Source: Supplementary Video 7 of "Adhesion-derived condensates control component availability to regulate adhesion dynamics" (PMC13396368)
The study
The authors use human osteosarcoma (U2OS) cells to study TNS1, which links integrins to the actin cytoskeleton. GFP-TNS1 can be found in focal adhesions, in round membraneless cytoplasmic bodies called condensates, and diffusely in the cytoplasm. They test whether stress-activated kinases influence where it is.

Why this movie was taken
It is the non-treated control for a companion movie of cells given sodium arsenite, an inducer of oxidative stress. The cells have doxycycline-inducible GFP-TNS1, the only marker described. Live spinning disk confocal imaging, one panel. The colours appear to be an intensity scale for the single GFP channel (black/blue low, through magenta, to white high); the paper text does not explain the scale. One image per minute for 60 min; the printed clock reads 00:00 to 01:00 (hours:minutes). Scale bar 20 µm.

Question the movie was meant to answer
Without added stress, how is GFP-TNS1 distributed between condensates and the surrounding cytoplasm over one hour, and does this change?

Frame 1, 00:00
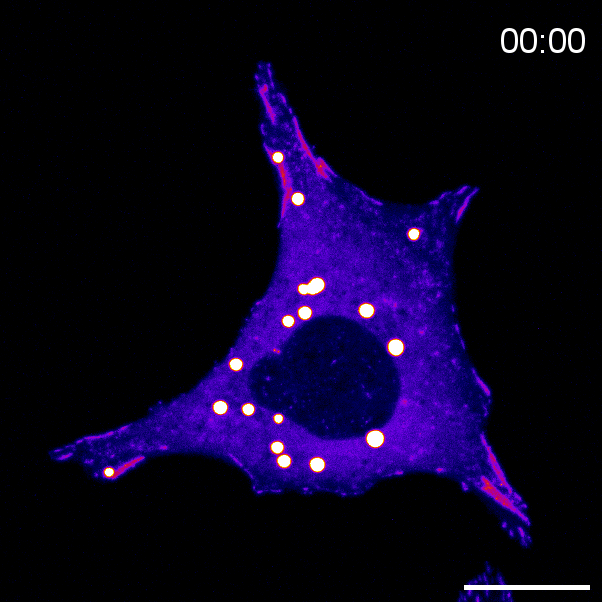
This U2OS cell divides its GFP-TNS1 among three pools: focal adhesions, condensates and a diffuse cytoplasmic pool. In adhesions, TNS1 couples integrin tails to actin. The elongated adhesions here concentrate at the tips and flanks of the cell's arms, with concave edges between them, as expected where actomyosin tension pulls on a few anchored corners.

The cell already holds nearly twenty round condensates without added stress, most about 2 µm across and many near the nucleus. Their roundness fits liquid-like bodies shaped by surface tension. Above the nucleus, two or three touch in a lobed cluster, possibly mid-fusion, though one frame cannot separate fusion from simple contact. A few lie in the arms, some beside adhesions, but that does not show exchange between the two. The diffuse pool fills the cytoplasm and is largely excluded from the nucleus.

In phase-separating systems generally, condensates persist while the surrounding protein stays near its saturation concentration, and phosphorylation can shift that threshold. Induced expression probably favours condensation here. This control asks whether the partition holds for an hour without arsenite. Condensate signal is saturated, so their number and size, plus cytoplasmic level, will be the more reliable readouts.

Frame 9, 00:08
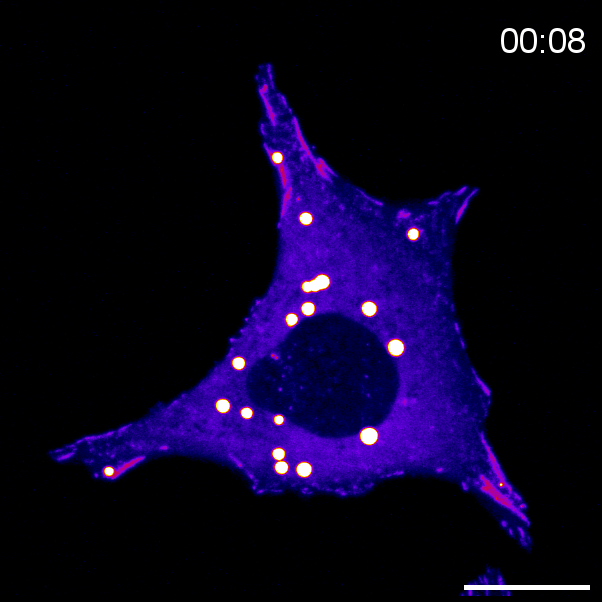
The cell keeps TNS1 partitioned much as before, but its condensates are mobile. All the large bodies persist at similar sizes and the cytoplasmic level shows no clear change, so there is no net dissolution or growth. One condensate in the upper arm moves about 3 µm toward the nucleus, mostly after 00:04, while those beside adhesions in the upper and left arms barely move. Crowded or attached actin may hold the latter; cytoskeletal flow or transport could carry the former.

Below the nucleus, one condensate approaches its neighbour, appears to touch it around 00:05, and is separate again by 00:08. Contact alone therefore does not ensure fusion, unless the bodies merely overlapped at different depths. The lobed cluster also fails to round up, weakening the earlier mid-fusion idea: its bodies may be docked, or viscous and fusing slowly.

A tiny bright TNS1 spot appears at the lower-right adhesions by 00:07, perhaps a nascent condensate or one entering the focal plane.

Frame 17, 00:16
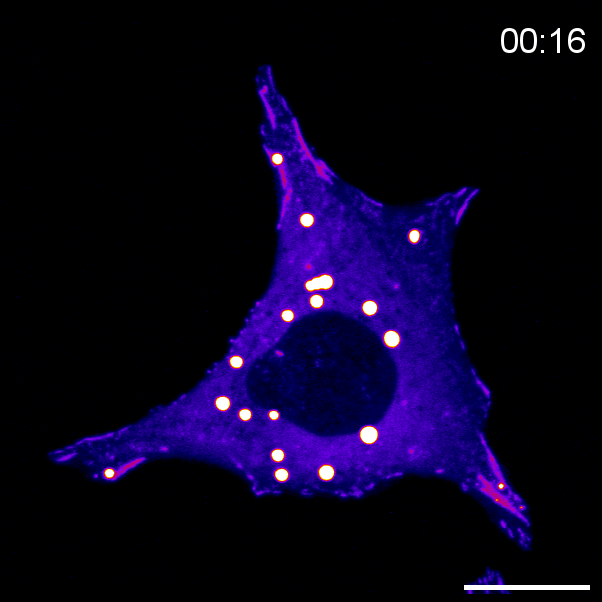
The cell still holds its TNS1 partition steady, and the new activity is in small bodies at adhesions. All the large condensates persist at about the same size, and the cytoplasmic level shows no clear change. The small spot at the lower-right adhesions stays in place and enlarges, and two more bright points appear nearby by 00:16. Growth in place while the adhesions stay sharp favours nascent condensates over bodies entering focus. TNS1 concentrated at adhesions may help seed them. Faint spots also appear in the cytoplasm from about 00:12, but could be small condensates or out-of-focus ones.

Contact again fails to produce fusion. Below the nucleus, a pair that touches around 00:10 moves apart by about 1 µm by 00:16, while a third condensate comes back to within about 1 µm of that pair at 00:09, does not touch, and then withdraws by about 4 µm. The lobed cluster stays lobed. These bodies probably have a barrier to coalescence, though depth overlap remains possible. The upper-right condensate becomes oval from about 00:12, either deformed by its surroundings or joined by an unresolved small partner.

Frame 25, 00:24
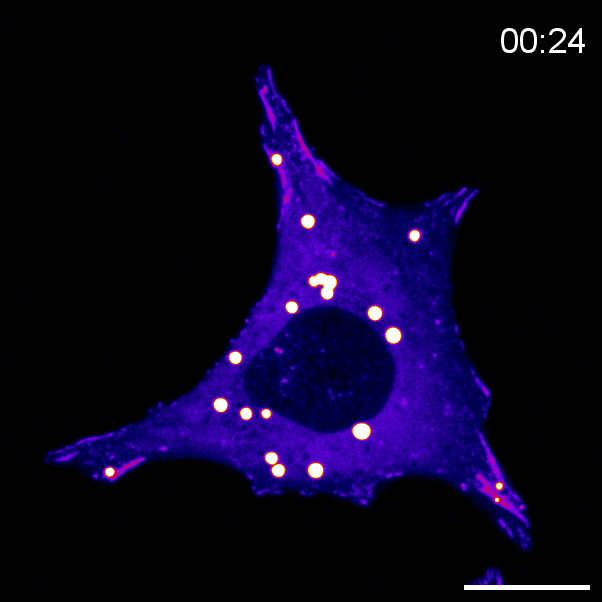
The cell gathers its condensates without merging them, while TNS1 partitioning stays steady: all the large bodies persist at similar sizes and the cytoplasmic level shows no clear change. Above the nucleus, the neighbouring condensate closes the last gap and joins the lobed cluster by about 00:23. The cluster bends from a row into a hook with distinct lobes, so its members can shift against one another without rounding up. That fits docked or very viscous bodies, though depth overlap remains possible. Below the nucleus, two condensates also come together by 00:23 and still look separate. Cytoskeletal or cytoplasmic flow probably drives these approaches.

At the lower-right adhesions, the first small body grows from about 0.8 to 1.1 µm across and the second from about 0.4 to 0.7 µm, strengthening the case for local growth, while a third stays tiny. The upper-right condensate is nearly round again, so its oval shape was temporary. The TNS1 points over the nucleus, few until now apart from a persistent doublet near its left edge, multiply from about 00:22; they are possibly small adhesions beneath it, seen more clearly after a slight focus shift or newly formed.

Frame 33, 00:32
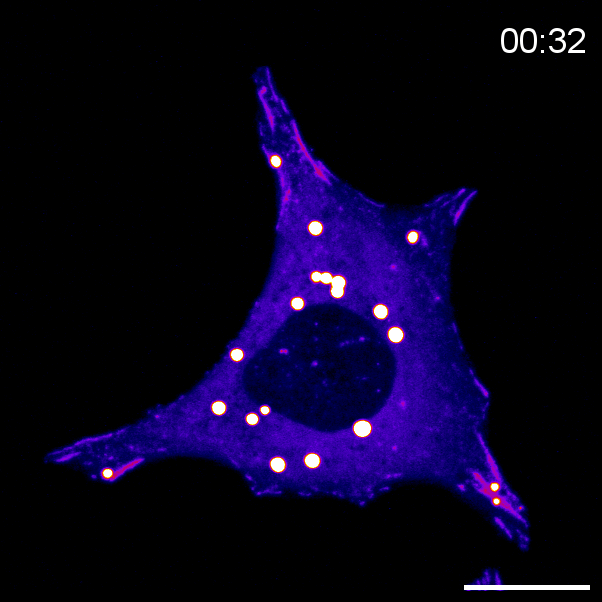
The cell fuses two of its condensates, so these TNS1 bodies can coalesce like liquid. The pair below the nucleus, in contact since about 00:23, is still two-lobed at 00:26 but a single round body at 00:27. It is about 2.4 µm across against about 2.1 µm for each parent, as expected if their volumes combined; depth overlap would not readily explain that. Surface tension rounded it within about a minute, so the earlier idea of a general barrier to coalescence needs softening: contact probably has to last until a bridge forms.

The cluster above the nucleus instead loosens from a hook into a chain of four distinct lobes, supporting docking rather than slow fusion there. Fusion redistributes condensed TNS1 without requiring exchange with the cytoplasm. The cytoplasmic level has slipped gradually, to about a tenth below its start; slow bleaching would do this, and so would slow uptake into condensates. At the lower-right adhesions, both small bodies keep enlarging, to about 1.4 and 1.1 µm, and the first carries a small bump on its flank from 00:25 to about 00:29, perhaps a tiny partner it absorbs. A faint TNS1 patch appears beside the upper-right condensate from about 00:26; its origin is unclear.

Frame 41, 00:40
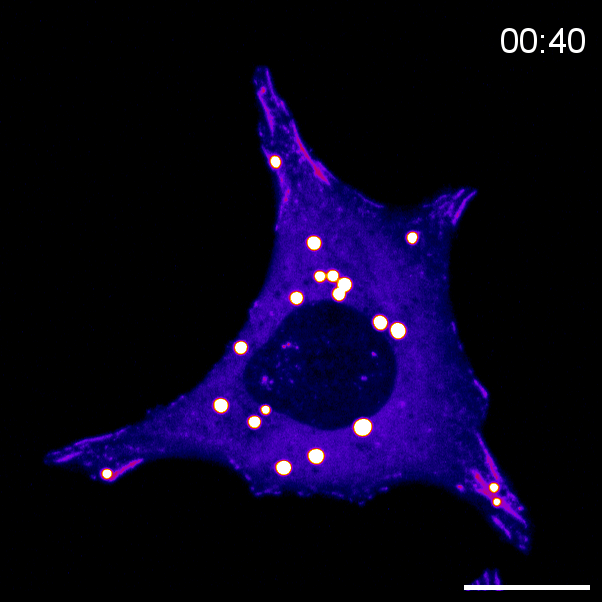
The cell pulls its docked condensates apart as easily as it brings them together. Above the nucleus, the four-body chain loosens until its members have distinct outlines around 00:36. Two then touch at 00:37, part at 00:38–00:39 and touch again by 00:40 without rounding up. Bodies that separate intact had probably not merged, so docking fits better than slow fusion up to now, and some apparent overlap was probably bodies at different depths or saturated edges blending. On the nucleus's right flank, two condensates draw to within near-contact, mostly after 00:37, but remain separate. Another moves about 2 µm toward the cluster, probably carried by cytoskeletal or cytoplasmic flow.

All twenty bodies persist, the large ones at similar sizes, and the cytoplasmic level shows no clear change over these minutes, so movement is not altering the partition. Both bodies at the lower-right adhesions still enlarge, more slowly than before, to about 1.5 and 1.3 µm. The faint patch beside the upper-right condensate fades by 00:35. TNS1 points over the nucleus rearrange, with a new group near its left edge; this could be adhesion turnover beneath it or a slight focus change.

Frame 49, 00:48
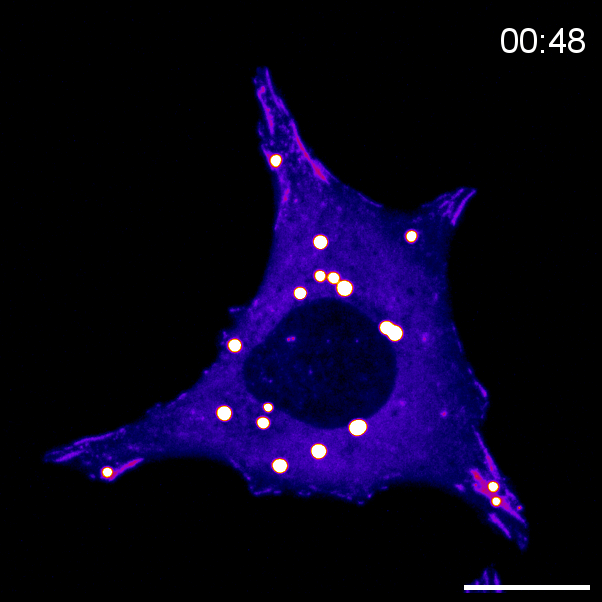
The cell fuses a second pair of condensates, so coalescence continues without stress. In the cluster above the nucleus, the two bodies in contact since about 00:40 draw together, still two-lobed at 00:45 but one round, slightly larger body at 00:46. This pair merged after about six minutes of continuous contact, having touched and parted before. As in the first fusion, rounding took about a minute once it came, so the slow step is probably forming a bridge.

On the nucleus's right flank, two condensates meet around 00:44 and their centres close from about 3 to less than 2 µm, leaving a two-lobed body at 00:48: early fusion, or overlap in depth.

The count falls from twenty to nineteen by merger, not dissolution, and the cytoplasm keeps dimming only slightly. The two bodies at the lower-right adhesions continue their slow growth. The cell also extends small protrusions from its left edge from about 00:44. Most TNS1 points over the nucleus fade by 00:47, from adhesion turnover or a focus shift.

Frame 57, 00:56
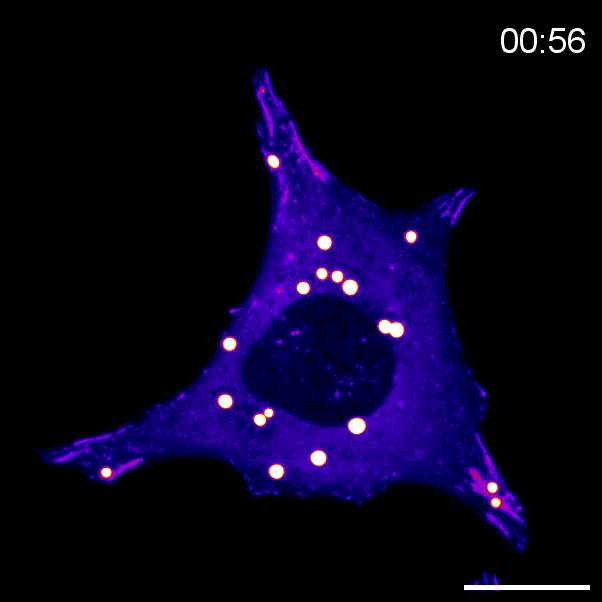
The cell lets contacting condensates separate again, so contact remains reversible and only sometimes leads to fusion. On the nucleus's right flank, the two-lobed pair draws closest at 00:49–00:50, with centres about 1.3 µm apart, then reopens to about 2 µm by 00:53. This weakens the early-fusion reading: liquid bodies joined by a wide bridge should round up, so these are probably docked or overlapping in depth. Above the nucleus, another touching pair parts by about 00:53.

All nineteen bodies persist and the cytoplasmic level shows no clear change. At the lower-right adhesions the two small bodies edge up to about 1.7 and 1.5 µm, but the tiny third spot fades away by about 00:55, perhaps dissolved or out of focus, so not every small body grows. The upper-arm condensate beside the adhesion, slightly elongated since about 00:30, becomes clearly oval from about 00:50, probably squeezed or pulled by its surroundings.

TNS1 points appear under the nucleus's right half by 00:55–00:56 while a doublet on its left barely changes, favouring new small adhesions over a uniform focus shift. Some left-edge protrusions have retracted.

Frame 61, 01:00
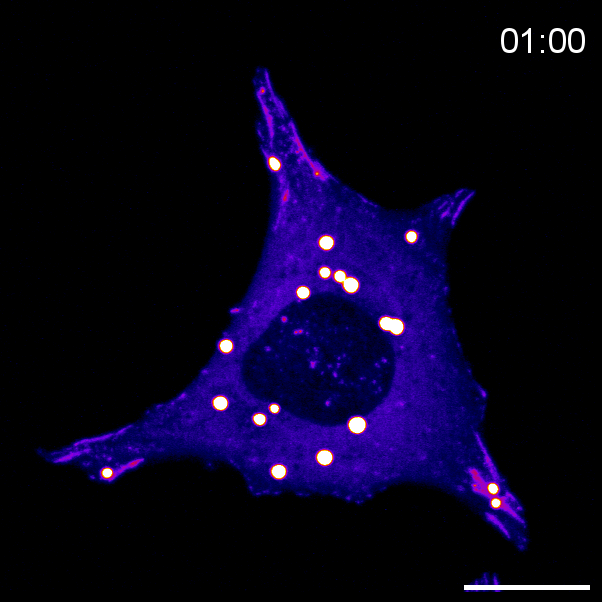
The cell ends its unstressed hour with TNS1 still partitioned between bright condensates and a dim cytoplasm: all nineteen bodies from 00:56 persist at similar sizes. The cytoplasm is nearly a fifth dimmer than at 00:00, a slow decline spread over the hour; bleaching could cause it, and uptake into condensates could contribute, but it is opposite to release from them. Across the hour, the condensates move, make and break contacts, and twice fuse, while two small bodies grow at the lower-right adhesions; none of the large bodies dissolves. TNS1 could also exchange continuously with the cytoplasm unseen.

Contact remains reversible. Below the nucleus, a touching pair parts by 00:57, while above it a small condensate closes against its larger neighbour by 01:00 without rounding. At the lower-right adhesions, the first body stretches toward the second at 00:57 and is nearly round again a minute later, no larger. The right-flank pair stays two-lobed, some 16 minutes after meeting, which further favours docking or depth overlap over fusion.

Under the nucleus, TNS1 points multiply on the right half, mostly by 00:58, and one near the left edge brightens while the neighbouring doublet persists. This strengthens the case for new small adhesions, though a slight focus change could contribute.

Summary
This U2OS cell divides GFP-TNS1 among focal adhesions, 19 round condensates and a diffuse cytoplasmic pool, and keeps that division for the hour. Its condensates are mobile. One travels about 8 µm from the upper arm toward the nucleus, while those beside adhesions in the upper and left arms barely move. Cytoskeletal flow or transport probably carries the former, and crowding or attachment may hold the latter.

Condensates repeatedly touch and separate, but one pair fuses at 00:27 and another at 00:46, after about four and six minutes of contact. Each rounds within about a minute, so the bodies are liquid-like and bridge formation is probably the slow step. Two small bodies appear at the lower-right adhesions, the first from about 00:06 and the second by 00:16, and both grow through most of the hour, to about 1.7 and 1.6 µm. These gains offset the two fusions, leaving 19 bodies at 01:00. No large body dissolves. TNS1 points under the nucleus come and go and increase after 00:55, probably as small adhesions, although a focus shift could contribute.

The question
Without added stress, this cell keeps bright condensates and a dimmer cytoplasmic pool, with no sign of release from one to the other. Frames 00:00, 00:32 and 01:00 show this best: all the large bodies persist or fuse, only small ones are added, and the total condensate area is unchanged. In the companion arsenite movie the cytoplasm instead brightens by about 80% while condensate area falls by about 70%.

The answer is partial. The cytoplasm dims steadily, by nearly a fifth over the hour. Most unfused condensates keep their size, but three in the arms widen slightly, by 0.15–0.25 µm. Bleaching could explain the dimming, but slow uptake into condensates is not excluded. Saturated condensate signal hides changes in their concentration, exchange is invisible, and this is one cell with depth unresolved.

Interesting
First, small condensates arise and grow at the lower-right adhesions, while the adhesions there lose about a quarter of their brightness and the one beside the upper-arm condensate about a third by 00:35; the left-arm adhesion dims far less. Adhesions may seed condensates or supply their TNS1. The related tensin 3 releases spheres from adhesions that fuse in the cytoplasm (PMC12637021), and another supplementary movie of this study is described as TNS1 condensate formation upon adhesion disassembly. Local growth is fairly certain; transfer is speculative, given possible bleaching. Photoconverting TNS1 in adhesions and following it, or testing integrin-binding mutants, would address this.

Second, contact is a poor predictor of fusion: the right-flank pair stays two-lobed from about 00:44 to 01:00, its centres closing to 1.3 µm and reopening, whereas the two fused pairs round quickly. A surface layer or cytoskeletal mesh may delay bridging, but depth overlap could mimic docking. I am moderately confident. Fast z-stacks with an actin label, plus actin disruption, would test it.

Third, the upper-arm condensate moves toward the nucleus in two main bouts, about 3.5 µm by 00:08 and 4 µm between about 00:26 and 00:41, with a pause between, while the adhesion-side bodies stay put. This suggests intermittent transport or local tethering. The movement is clear but its cause is unknown. Tracking many cells during myosin inhibition or microtubule depolymerisation would separate the mechanisms.

